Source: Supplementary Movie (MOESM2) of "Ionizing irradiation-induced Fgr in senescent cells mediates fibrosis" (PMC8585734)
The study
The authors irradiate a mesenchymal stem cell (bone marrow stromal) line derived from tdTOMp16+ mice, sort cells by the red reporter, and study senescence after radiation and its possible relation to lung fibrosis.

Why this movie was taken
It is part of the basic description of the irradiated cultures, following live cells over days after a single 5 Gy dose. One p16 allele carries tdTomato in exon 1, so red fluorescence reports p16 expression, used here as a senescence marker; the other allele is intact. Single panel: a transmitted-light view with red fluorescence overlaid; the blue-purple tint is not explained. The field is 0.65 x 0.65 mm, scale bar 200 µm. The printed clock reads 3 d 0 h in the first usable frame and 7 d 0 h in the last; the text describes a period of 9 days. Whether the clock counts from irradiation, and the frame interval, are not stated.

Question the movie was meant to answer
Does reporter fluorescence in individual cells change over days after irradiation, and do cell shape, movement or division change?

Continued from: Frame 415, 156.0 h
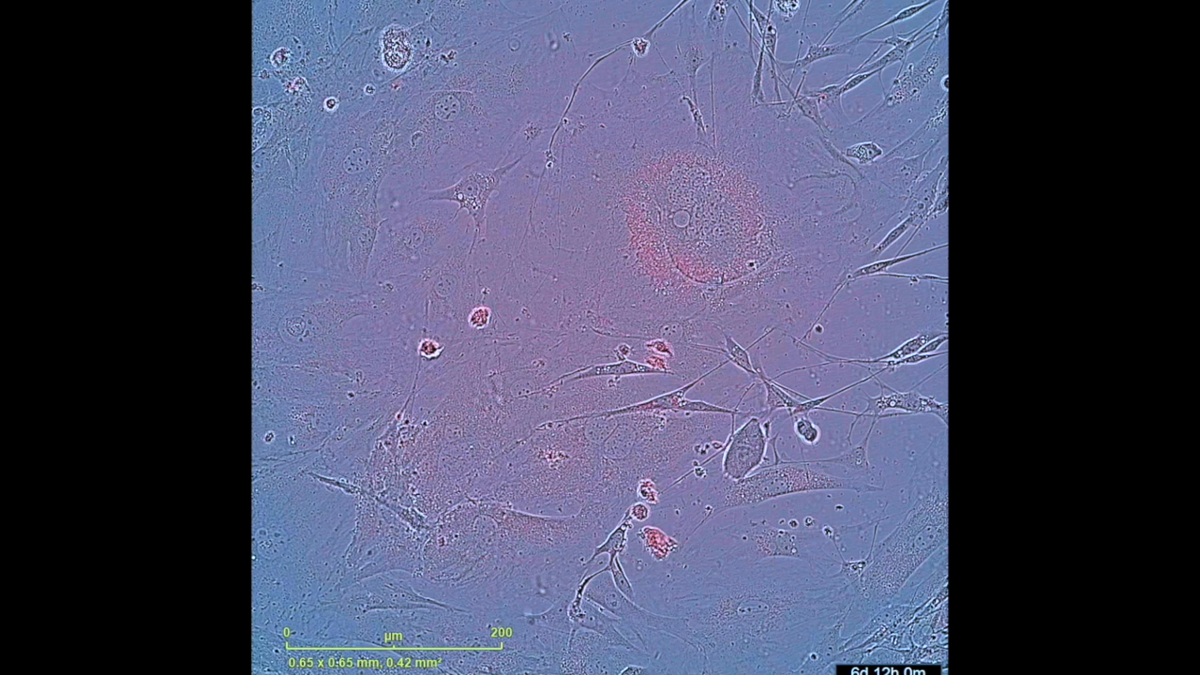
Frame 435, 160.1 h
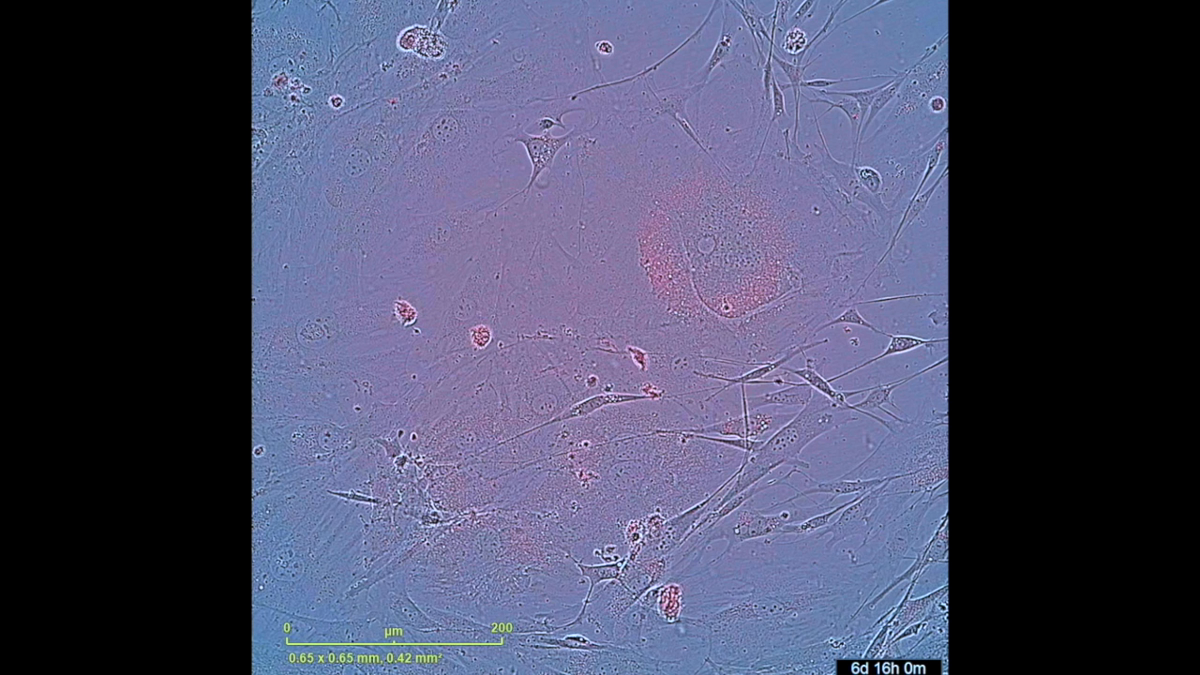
The oval cell that rounded up has survived and respread: by 6 d 14 h its thick, sharply rimmed body is gone, and broad granular cytoplasm with large nuclei fills its site and the space beside it. By 6 d 16 h this has drawn out into long, parallel cells, one with prominent nucleoli. Mitotic exit is probable, but the red-granular neighbour lay there too, so no daughter pair can be assigned. The small refractile body has also gone, with two angular cells spread nearby at 6 d 14 h, so it more likely respread than died.

The star-shaped cell crawls on for about 80 µm across the sheet rather than turning back, while a long slender process nearby retracts.

The giant cell's displacement is largely shared with its neighbours. Its vacuole and paired red arcs persist with the summed red unchanged, still well above day 3, but the seam now curves through its cytoplasm, probably a fold or an overlapping edge. A flat cell lying under the red clumps shows red granules, consistent with engulfment rather than p16 induction.

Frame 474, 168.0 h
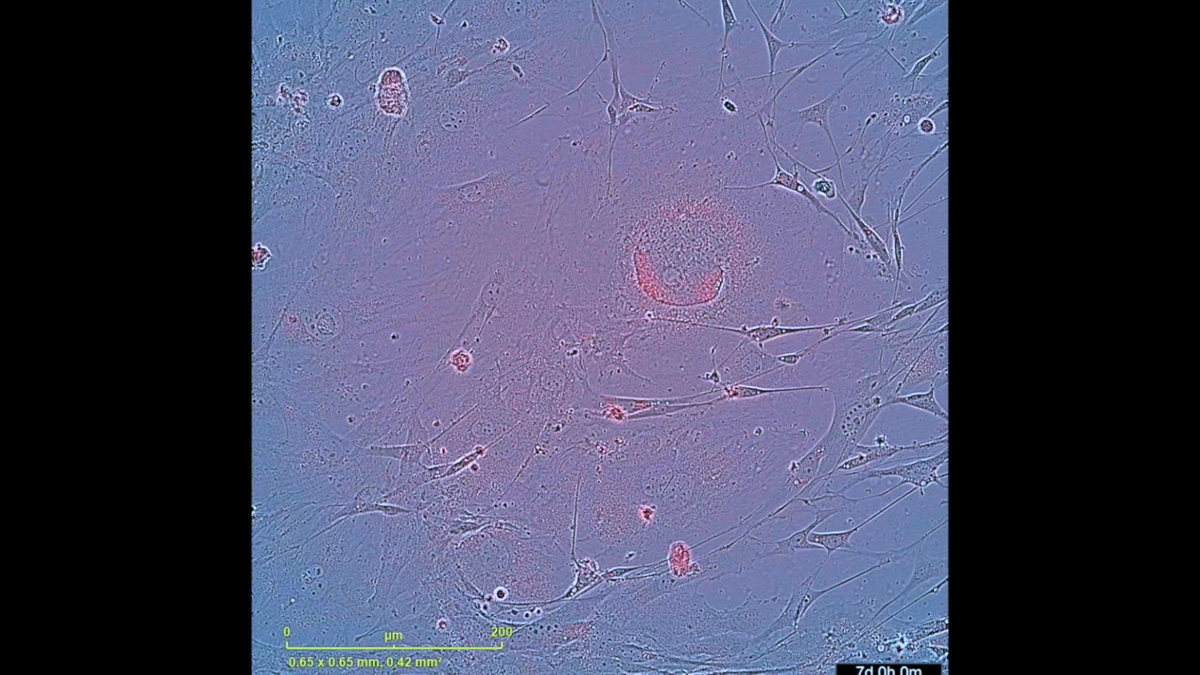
The giant cell ends the movie still multinucleated and still contracting. Its sharply rimmed central dome, broad at 6 d 22 h, has tightened around the nuclei by 7 d 0 h, leaving a thin granular skirt outside. Its crescent narrows and brightens along the rim next to the vacuole while its summed red stays the same, so this last brightening is thickening and organelle gathering. It has also shifted about 40 µm while sheet nuclei moved little, so it is displacing itself.

Motile cells keep making and breaking contacts: a slender strand reached the margin of the broad, large-nucleolus cell at 6 d 22 h, and two hours later its tip ends free. That broad cell has moved roughly 65 µm, undivided. No division can be assigned here. The unspread granular remnant of the refractile pair in the sheet has itself become clearly red, so a dead cell can light up in this channel.

A flat cell in the sheet shows clearer perinuclear red, but in the hazy region. Over four days, then, division, death and crawling all continue. One traceable cell, the giant, gained red about three- to fourfold, mostly between 4 d and 5 d 12 h, then levelled off; tdTomato or autofluorescence could account for it. The motile red-granular cell gained none, and weaker induction elsewhere cannot be excluded.

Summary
Bone marrow stromal cells crawl, spread and divide. DNA damage can stop their cycle through p53/p21 and, from other work, through later p16; tdTomato reports one p16 locus here. At 3 d the culture already mixed flat sheet cells, slender crawlers and one giant multinucleated cell. Arrest was incomplete: probable divisions occurred around 3 d 0–2 h, 3 d 6–8 h, 3 d 14–16 h, 4 d 0–4 h, 4 d 18–22 h, 5 d 6–8 h, 5 d 10–14 h and 6 d 6–8 h. Other rounded cells failed or died. One stayed round from 4 d 18 h to 20 h, probably left mitosis with two nuclei, rounded again at 5 d 16 h, then became granular, fragmented and drifted at 5 d 18–22 h. The giant cell contracted into two joined bodies at 3 d 18 h, respread by 3 d 20 h and was a single cell with smaller, more numerous nuclei by 4 d 0 h, probably after failed division. It survived to 7 d, migrated, and accumulated red around its nuclei. Slender cells kept crawling, and many occupied open substrate by 7 d, although the viewed area moved about 120 µm between 5 d 22 h and 6 d 0 h.

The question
Partly. Shape, movement and division clearly vary: cells round, respread, crawl, divide or die, although the first frame is already at 3 d and no unirradiated control is shown, so change caused by radiation cannot be measured. For the reporter, one cell does change. The giant cell's red, summed over the cell and corrected for local haze, about doubles by 4 d 12 h, reaches three to four times its day 3 level by about 5 d 12 h and then stays level. Control areas and the motile red-granular cell, followed to about 6 d 10 h, show no such rise, so a change in display brightness does not explain it. Gathering and thickening explain the changing crescent, not the total. The cause is not settled: p16 induction fits, but the red is granular and perinuclear, and in human stromal cells autofluorescence rises with cell size and with senescence markers including p16 (PMC6376004). Debris carries much of the strongest red.

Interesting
First, the giant cell may repeatedly fail division yet survive, and its red rose in the day or two after the failed attempt. One failed attempt is probable; its origin before 3 d is a guess, and one cell cannot show cause. Irradiated tumour cells lacking p53 or p21 also form long-lived multinucleated giants (PMC5343895). Histone and membrane reporters with faster imaging would separate mitotic slippage, failed cytokinesis and fusion, and a reporter-negative line imaged in the same channel would separate tdTomato from autofluorescence.

Second, flat cells may engulf red debris. A red mass broke up over the lower flat cells around 5 d 2–4 h, and granules later lay near their nuclei; a dead cell in the sheet also became red by 7 d. I am moderately sure of the association, less of uptake. If real, neighbours could be sorted as falsely p16-positive. Mixing labelled dying cells with reporter-negative cells, with lysosome staining and p16 mRNA measurement, would test this.

Third, slender cells became more numerous while flat cells persisted, suggesting that a less damaged, still dividing subset repopulates the dish. Confidence is low, because the viewed area itself moved on day 6, and immigration and shape changes also contribute. Wider-field lineage tracking with EdU, γH2AX and p21 staining, beside unirradiated cultures, would test it.

